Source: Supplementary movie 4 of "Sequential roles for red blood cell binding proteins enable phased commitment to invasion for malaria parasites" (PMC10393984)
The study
The authors film Plasmodium knowlesi, a zoonotic malaria parasite with relatively large merozoites (the invasive form, released when a mature schizont bursts), meeting red blood cells (RBCs) in culture. They also tag, remove or block two parasite proteins that bind RBCs, to test what each does in invasion.

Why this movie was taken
It belongs to the first part, which describes unmodified parasites and compares human with macaque RBCs. From the text, this movie shows macaque RBCs; its full legend was not available, so the host cell and the lack of treatment are inferred. Purified schizonts were mixed with fresh RBCs in a chamber slide at 37 °C. It is a single grey transmitted-light panel with no fluorescent marker. The printed clock runs from 0 to 114 s; the methods give 1 frame per second, but this file has more distinct frames than that. Scale bar 5 µm.

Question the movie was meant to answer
How do merozoites behave when they contact macaque RBCs, and what, if anything, happens to the shape of the RBCs they contact?

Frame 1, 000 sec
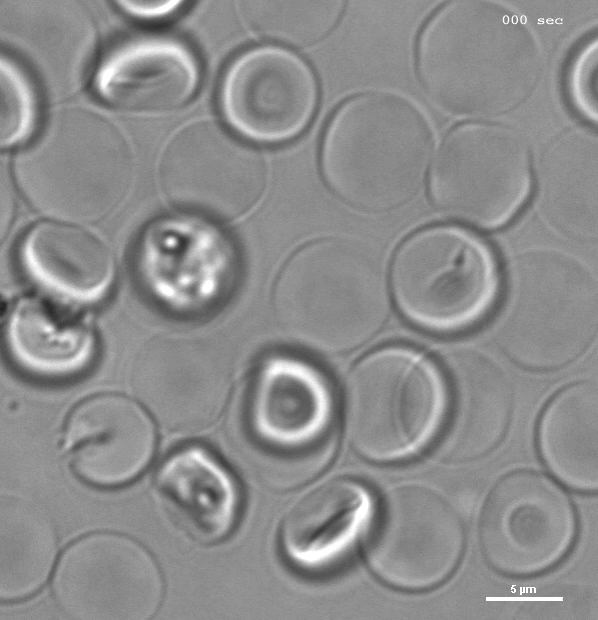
Plasmodium knowlesi multiplies inside a red blood cell as a schizont until that host bursts and frees a brood of merozoites, which must then find a new cell; in culture, isolated P. knowlesi merozoites keep invading for up to about 30 min (PMC6033891). From other work, a merozoite first sticks to a new RBC through surface and secreted ligands, turns its apical end to the membrane, discharges rhoptries and micronemes, forms a tight junction and pulls itself inside with an actin-myosin motor. The RBC contributes a soft membrane over a spectrin skeleton, which can wrap and dent around the parasite. Here merozoites meet what are inferred to be macaque RBCs, to see how they move on the surface and whether contact deforms the host.

The system appears to be just before release. Two cells have the lumpy, refractile interior of late schizonts, each with a compact spot that is probably haemozoin, the crystallised waste of digested haemoglobin; one is rounded, the other angular. I see no clear burst of free merozoites. Most neighbours look uninfected, and the many pale discs are probably intact RBCs lying flat near focus, where they give little contrast. A few RBCs are already creased or notched, one with small bodies at its notch, so existing shape irregularities must be separated from any deformation that begins on contact.

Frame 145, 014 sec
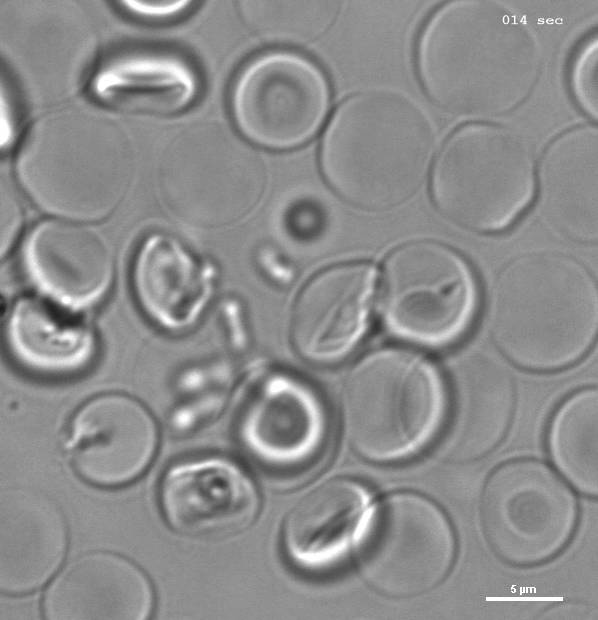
The rounded schizont ruptures within the first second: a first rod is expelled at about 0.4 s, and by 0.8 s the whole brood is out with its dark haemozoin-bearing residual body, which drifts off. Egress is fast; in other *Plasmodium* work, proteases first weaken the vacuole and host skeleton, then the membrane opens abruptly. Several merozoites then look rod-like, unlike compact round bodies, though two lying end to end could look the same.

Merozoites reach the smooth pale cell beside the burst by about 7 s. By 9 s it is deeply folded, and at 14 s still sharply creased. A second pale cell, exposed where the schizont sat, crumples between 12 and 14 s with small bodies at its edge; collapsed host membrane is a less likely alternative. Adhesion plus parasite motor force probably bends the membrane, since non-contacted neighbours stay smooth. Another merozoite sits on the rim of the thick ring-shaped RBC without obvious denting. No entry is visible, and the angular schizont remains unruptured.

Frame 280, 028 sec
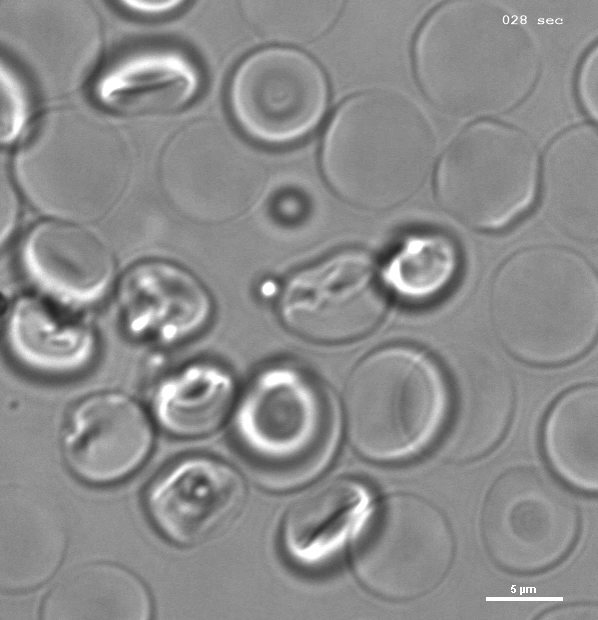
Merozoites are now working on several RBCs at once, repeatedly buckling the host membrane. The RBC touching the first folded cell goes from a shallow dent to a tight fold between 14 and 16 s, then keeps changing shape and is cupped and compact by 28 s. The first folded cell is smooth and round again by about 19 s, creases by 21 s where a rod-shaped merozoite touches its edge, and stays folded. Such rapid recovery points to elastic bending of the spectrin-backed membrane rather than collapse. The creases outlast that merozoite's clear contact, so another parasite may be hidden in the folds. A further RBC, distinct by 18 s among the merozoites, crumples by 23 s.

Several separate rods, about 3 µm long, make truly elongated merozoites likelier than end-to-end pairs; the driving force is probably parasite gliding. The thick ring-shaped RBC has a merozoite at its rim yet does not fold, so contact alone is not enough. Entry is still not evident.

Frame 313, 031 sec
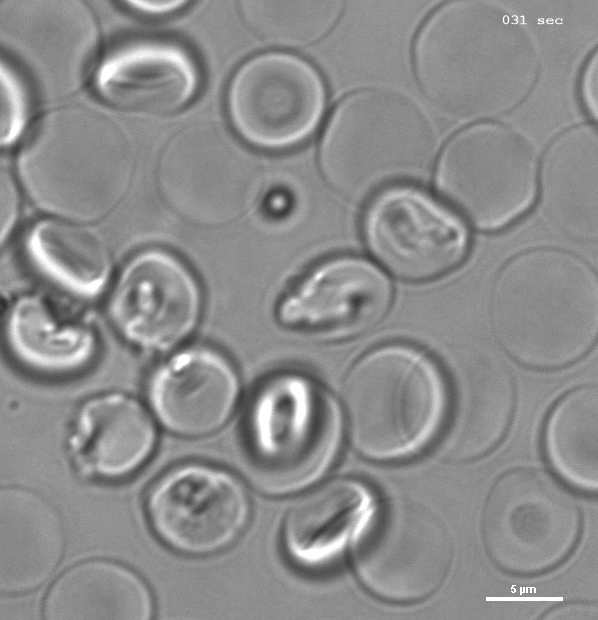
A merozoite now glides along the first folded RBC. It starts as a compact body touching the cell's edge, then looks drawn out as it travels roughly 6 µm around the rim in about 2 s. At about 3 µm/s this is faster than the average of 1.1 µm/s listed for gliding *P. knowlesi* merozoites (PMC13212327), so movement of the host membrane may add to it. The host opens smooth and round during that run, then crumples sharply around the parasite by 31 s. Motor-driven traction through surface adhesins would explain both movement and buckling; the trailing strand could be parasite body or pulled-up membrane.

The cupped partner RBC spreads and flattens but stays creased, while another smooths with a bright body still on its rim, so bending can relax without the parasite leaving. The RBC that carried a notch from the start grows a row of small beads along that flank between about 29 and 31 s, the first local roughening of a host surface. The thick ring-shaped RBC narrows to a slit by 29 s, weakening my earlier claim that it resists deformation, although it may have tilted.

The angular schizont rounds up within about a second around its haemozoin. In other *Plasmodium* work rounding precedes egress, so rupture may be near. I still see no entry.

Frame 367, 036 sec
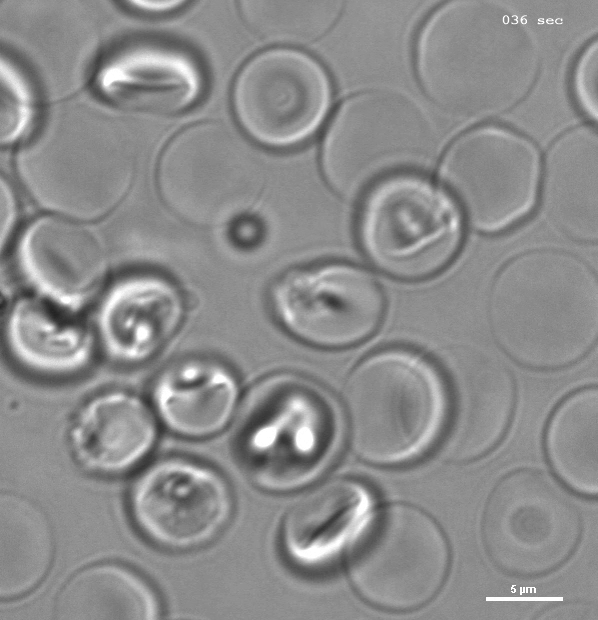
Deformation now starts around a merozoite that stays put. The RBC that had smoothed with a bright body on its rim remains round until about 34 s, then a crescent ridge forms beneath that body and deepens by 36 s into a broad dent cupping it. Stationary, focused bending suggests the parasite has anchored and is pulling or being wrapped, perhaps while reorienting, though I cannot tell which end faces the membrane and still see no entry.

The RBC just above draws into a teardrop at 32 s, pointing at this anchored body. The point then swings along the rim, and by 35 s small bodies sit on a different flank, where a faint bulge begins as the cell folds at 36 s. A gliding merozoite dragging membrane would fit, although more than one parasite may be present and the RBC may also have turned. The thick RBC over the pale cell goes from a slit to a horseshoe to three lobes. If it is the earlier ring-shaped cell, it clearly can fold, and tilt alone no longer explains it.

The first folded RBC partly relaxes into an oval. The rounded schizont remains intact.

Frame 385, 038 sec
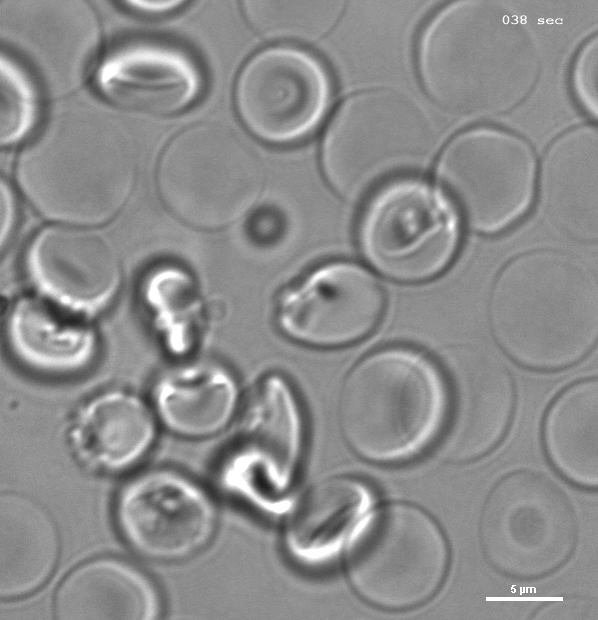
Merozoites are probably now bending two overlapping RBCs at once. The three-lobed thick RBC twists through a triangle into a hook and slides toward the edge of the pale RBC beneath it. By 37 s that pale RBC has folded into a half-moon, and at 38 s it is a narrow crescent with small bodies along its inner side. A parasite gripping both membranes could couple the two movements, though the thick cell may simply drag its neighbour.

The former teardrop RBC opens nearly round at 37 s, then crumples into a compact hourglass by 38 s, so its membrane still yields and recovers. A faint round body about 1 µm wide moves out from its rim on a thin strand; this could be a merozoite held by an adhesive membrane tether, or a host vesicle.

The anchored bright body just below keeps its dent almost unchanged, consistent with stable attachment, but it has not visibly entered. The rounded schizont shifts slightly yet stays intact.

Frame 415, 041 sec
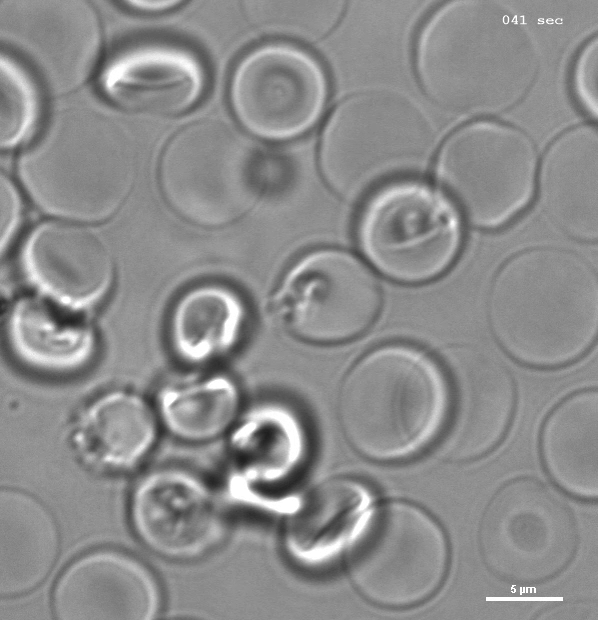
The pale RBC curls in on itself, probably because a merozoite is still pulling on its inner face. From about 39 s its crescent tips bend toward each other, and by 41 s it is a nearly closed C around a dark hollow; spontaneous curling is possible, and no parasite is clearly resolved inside. The thick RBC unbends from a hook into a straight bar by about 40 s, then barely changes while its neighbour keeps curling, which weakens my idea that the thick cell simply drags it.

The hourglass RBC springs open to an oval in under a second, then contracts into a compact cup. Its faint tethered body disappears from view, so its identity stays open.

The first folded RBC relaxes almost round as small bodies at its rim move outward. These could be merozoites losing their grip or host vesicles; easing as they move out favours release of traction.

The anchored body's dent flattens to a tilted ridge, with the body less distinct. I see no entry, and the schizont remains intact.

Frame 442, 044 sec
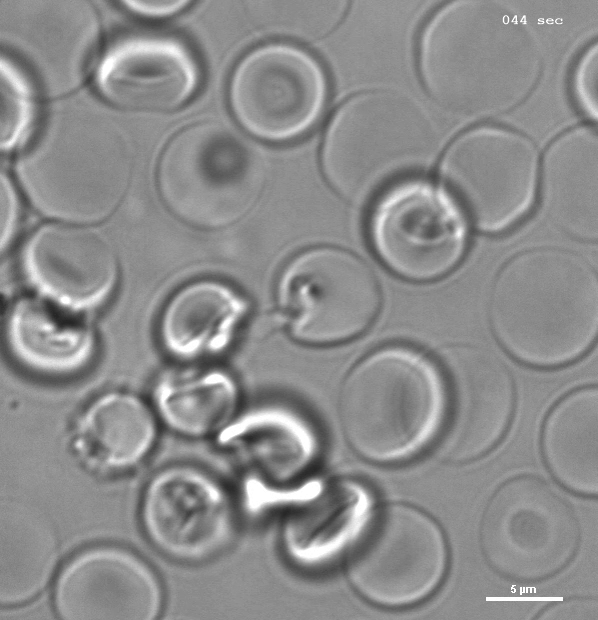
Merozoite contact now produces a local inpocketing instead of a whole-cell fold. The first folded RBC is otherwise round, but from about 43 s a narrow notch forms where the small bodies sat, with a dark refractile spot inside and a faint strand of roughly 3 µm trailing outside. At least one merozoite is probably still attached there, which weakens my reading that traction was being released. The notch could be early entry or simply a pulled crease; I see no parasite clearly internalised.

The strand points toward the cupped RBC, whose facing edge sharpens into a beak by 43-44 s. A merozoite or membrane tether may be linking the two, though a complete bridge is not resolved.

The curled pale RBC stays a tight C until about 43 s, then opens quickly into a wide arc by 44 s as its free tip lifts. A hold followed by fast opening is what elastic recoil after a sudden loss of traction would give. The thick bar levels without unfolding. The anchored body's ridge persists, and the schizont stays intact.

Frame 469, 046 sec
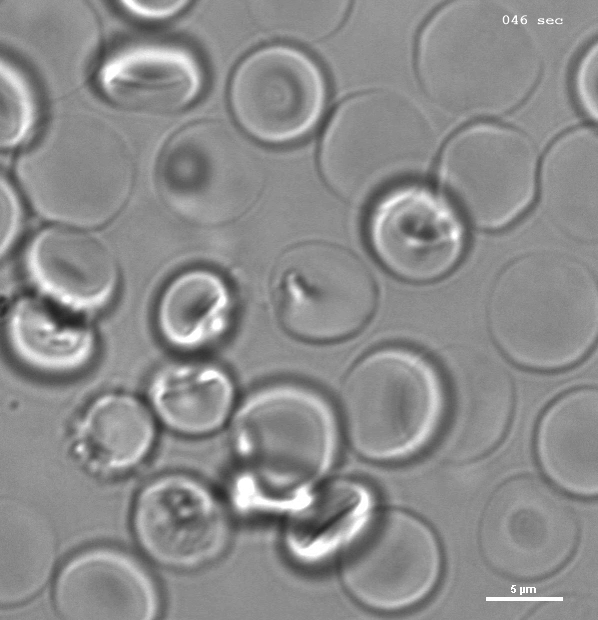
Traction on the pale RBC is releasing, and its membrane recovers almost completely. The arc widens steadily from 44 s and is a nearly round disc by 46 s, so even being curled almost shut left no lasting collapse. A small bright body sits at its edge near the former free tip; it may be a merozoite that has stopped pulling, or a last crease. The thick bar bows slightly along the reopened cell's edge but stays compact, so the two no longer deform together.

A fine strand almost spans the gap between the notched and beaked RBCs at about 45 s, then fades as the beak retracts and that cell contracts to an oval. This strengthens the idea of an adhesive tether that let go, though it may have left focus.

The notched RBC regains a continuous outline, with a bright, slit-like feature still just inside its rim. That could be a merozoite entering, or one lying in a fold over the cell; entry remains unproven. The anchored body's ridge persists and the schizont stays intact.

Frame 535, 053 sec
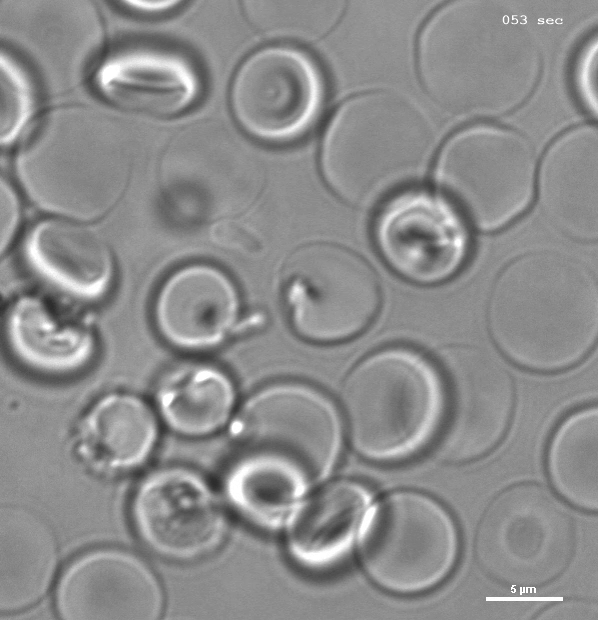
Merozoite traction is easing on most of these RBCs, and their membranes recoil. The former hourglass RBC is still creased at 50 s but is nearly round by 53 s, as a rod about 2 µm long swings out from its rim. A merozoite is probably held by one end here; the dark spot inside the RBC near its base could be a dimple, early junction or remaining fold, and no entry is visible.

A second body appears beside this RBC at about 49-50 s, compact at first, and by 52-53 s looks like a free rod about 3.5 µm long. It is probably a detached merozoite that was first seen end-on, so round bodies need not be a separate form.

The thick bar opens into a ring by 49-51 s, which shows recovery, perhaps with some tilt. The bright body at the reopened pale RBC shifts early to its contact with the anchored-body RBC, then stays there without folding either cell: attachment without strong traction. The notched RBC and anchored-body ridge persist; the schizont stays intact.

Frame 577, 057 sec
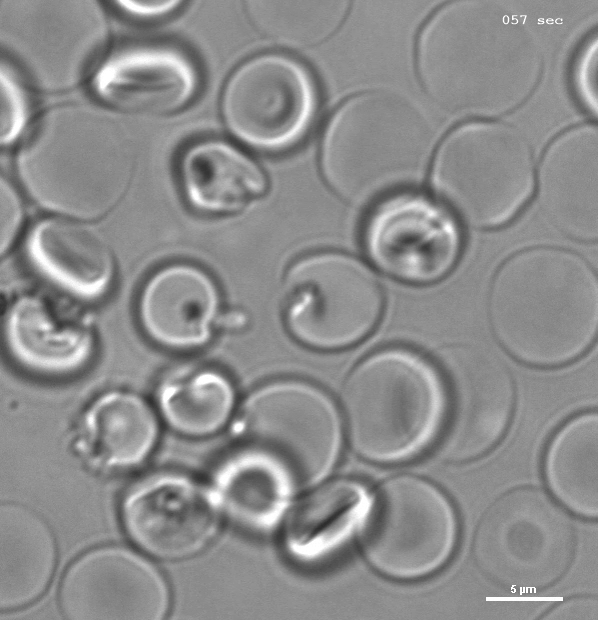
A merozoite that was probably free has now engaged a new host. The rod seen loose at 53 s lies beside a pale, round RBC just above; by 54 s it can no longer be followed separately, and a crease appears at that edge of the cell. By about 56 s the whole RBC has crumpled into a compact, folded oval, and by 57 s it has a notch. Contact followed by buckling within about two seconds supports active traction, and shows a merozoite may move on to another cell. The blurred dark spot over this RBC is the haemozoin-bearing residual body from the burst schizont, which had drifted there out of focus since about 41 s; it is parasite waste, so it does not point to a second merozoite.

The former hourglass RBC stays round, but its membrane now pulls in beside the rod's base, with a bright shoulder and dark spot there. The rod outside keeps its length of about 2 µm, so this suggests firm attachment or early indentation, not proven entry.

The thick RBC opens into an almost circular ring. The other attachments persist, and no schizont ruptures.

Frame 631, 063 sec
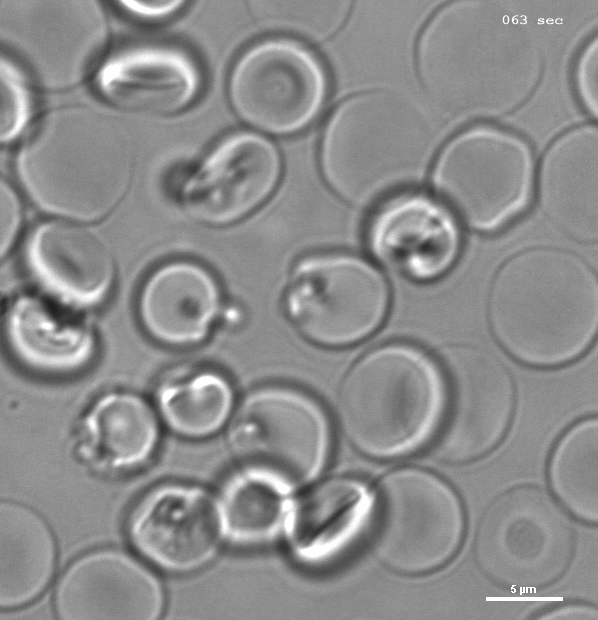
A merozoite that sat quietly for several seconds now engages the reopened pale RBC. Its bright body stays compact at the cell's edge until about 62 s; by 63 s it lies within the cell outline, in a small rounded pocket, while the rest of the RBC stays open. That makes my "attachment without strong traction" only a temporary state. The pocket could be local wrapping or the start of invagination, though a parasite lying over the rim would look similar.

The newly folded RBC stretches into a narrow oval by 59-60 s, then swings and broadens while its inner creases persist. The residual body slips out from behind one end and lies against it again by 63 s. It sits out of focus above the cell and has no motor, so the swing and the creases are better put down to the merozoite that engaged this host.

On the former hourglass RBC, the rod becomes a compact bright knob on a thin stalk from about 60 s, and its tip draws in from 2.0 to about 1.5 µm beyond the rim by 63 s, by contraction, early entry or tilting end-on. The notched RBC's bright slit spreads into a lumpy patch as its rim flattens by 62-63 s, suggesting renewed pulling. Entry remains unproven, and no schizont ruptures.

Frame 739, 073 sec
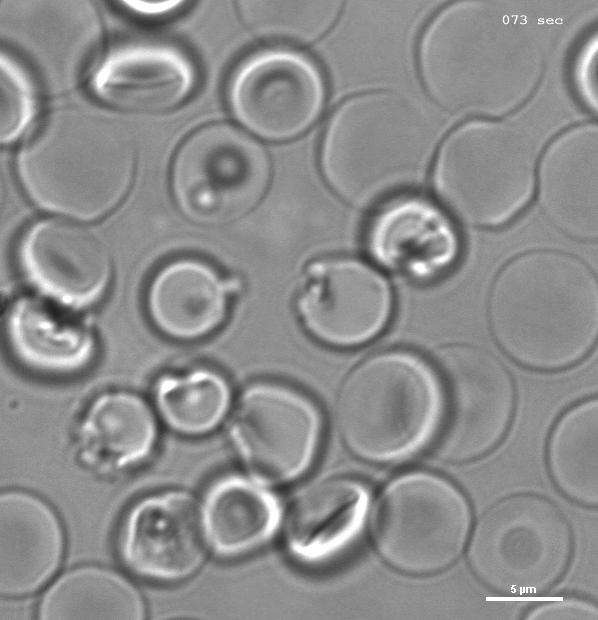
Merozoites now hold their hosts without keeping them folded, and one may be starting to enter. On the former hourglass RBC, the stalked knob draws in until only about 1.2 µm stands clear of the rim at 68-70 s. From 71 s it looks like a short straight peg, and a faint rounded body with its own outline appears just inside the rim at its base. A parasite part-way through the membrane, with its front end in a forming vacuole, would explain both; the pulled-in membrane seen end-on is the main alternative.

The recently crumpled RBC springs open into a smooth pale disc within 1-3 s. A bright spot remains over it, probably the merozoite that crumpled it. The out-of-focus residual body drifts across the same cell, overlaps the spot at about 68-70 s and separates again by 72-73 s, so its movement says nothing about how the merozoite is attached.

The reopened pale RBC argues against my "start of invagination": its pocket stretches from 68 s, then flattens into a beaded line about 3 µm long along a straightened edge. The merozoite was probably wrapped in a shallow fold and now lies along the rim. The notched RBC stays indented, and the schizont, more angular, remains intact.

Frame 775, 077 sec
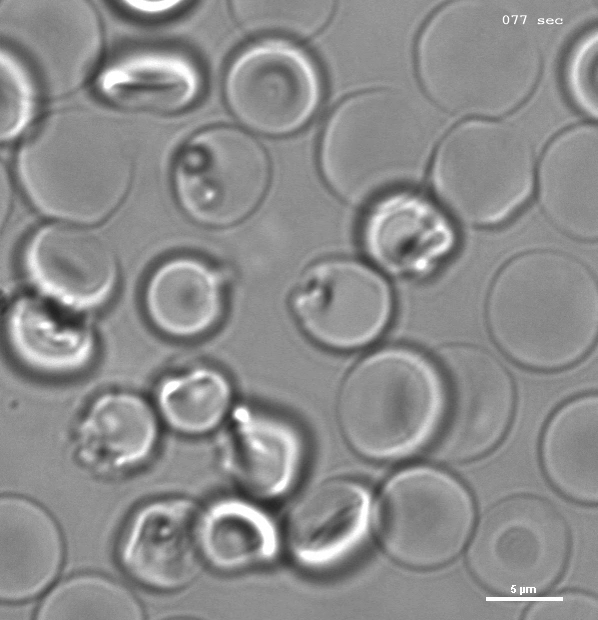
A merozoite on the former hourglass RBC probably slides most of the way in. Its peg shortens from about 1.2 to 0.4 µm beyond the rim, mostly between 74 and 76 s, while the rounded body just inside the rim at its base persists and the host's outline begins to shrink. Loss of length outside together with a body inside fits entry better than tilt alone. The dark spot recentres, so it was more likely the cell's own dimple than an early junction.

A merozoite renews its pull on the pale RBC that had reopened. The beaded line along its straightened edge breaks up at 74-75 s, the cell folds along a crease, and a bright body about 1 µm wide appears at the corner facing the anchored-body RBC. The fold then tightens slowly through 77 s. The merozoite has probably shifted along the rim and gripped that corner, although folded membrane could refract as brightly. Quiet contact and strong deformation can therefore alternate on one host.

In the round pale RBC above, the residual body drifts past the bright spot while the cell stays smooth; that spot, probably an attached merozoite, hardly moves. The schizont stays intact.

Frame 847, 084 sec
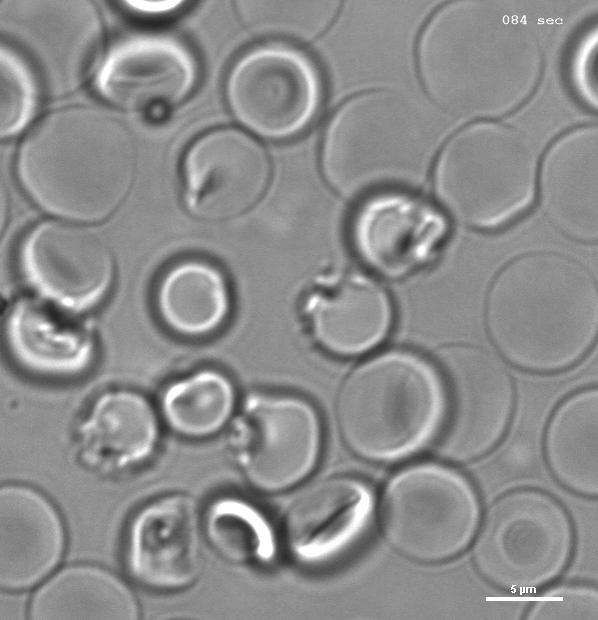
A merozoite has probably finished entering the former hourglass RBC. Its nub is gone by about 83-84 s, leaving a bright thickening of the rim at that place. The host is also smaller: its outline measured about 5.2 µm while the rod stood outside and is now about 4.4 µm, with a brighter rim. Detachment is less likely, since no rod was seen to leave. In *P. falciparum*, a host RBC loses surface area to the new vacuole and becomes more spherical straight after invasion (PMC8206130).

A merozoite's pull on the pale RBC narrows from folding the whole cell to denting one side. The fold opens within about 2 s, leaving a D-shaped cell with small bodies along its straight edge; by 83-84 s these form a compact cluster in a local pocket. The bright corner fades as the fold opens, so it was probably refracting membrane rather than a gripping merozoite.

The residual body leaves the round pale RBC by about 78 s and drifts to the oval RBC beyond, while the bright spot stays and gains a short crease. That host's outline has also been shrinking, although an untouched neighbour keeps its size. The notched RBC grows a beaded fringe from 82 s. This could be early echinocytosis, the spiky shrinkage seen after invasion in other *Plasmodium* work, or clustered parasite bodies and vesicles. The schizont stays intact.

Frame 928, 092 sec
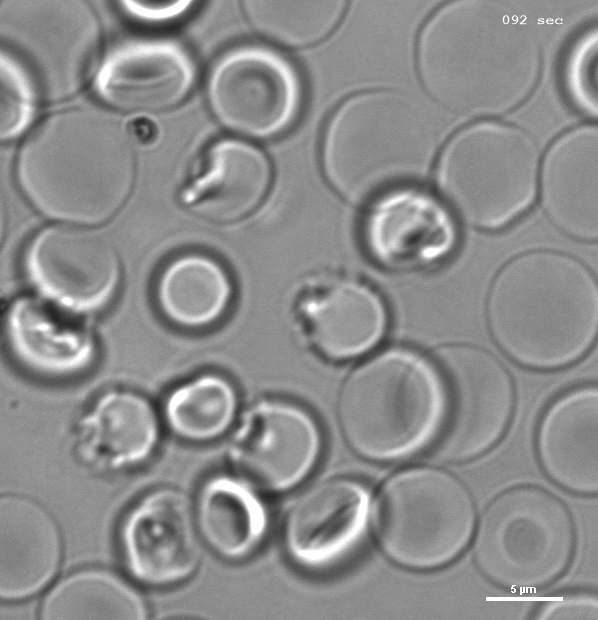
The contacted RBCs are probably changing from whole-cell buckling to rougher, more localised membrane damage or spiculation. On the RBC with the beaded cluster on one flank, fine spicule-like beads spread along the adjoining rim by 91-92 s, and two other contacted RBCs carry similar beading while most untouched neighbours stay smooth. That favours early echinocytosis over parasite bodies alone, although shed vesicles remain possible. Beading would not by itself prove entry: in *P. falciparum*, echinocytosis still follows attachment when internalisation is blocked (PMC8206130).

In the round pale RBC, the short crease deepens steadily from about 88 s into an angular notch with a bright, rod-like end, consistent with a merozoite pulling or indenting there. The residual body drifts off the oval RBC from about 90 s without having deformed it, a useful contrast with the RBCs touched by merozoites.

The pale RBC's pocket stays beaded, then narrows and tilts after 91 s. The thick RBC opens from crescent to ring again, perhaps largely by tilting. The schizont remains intact.

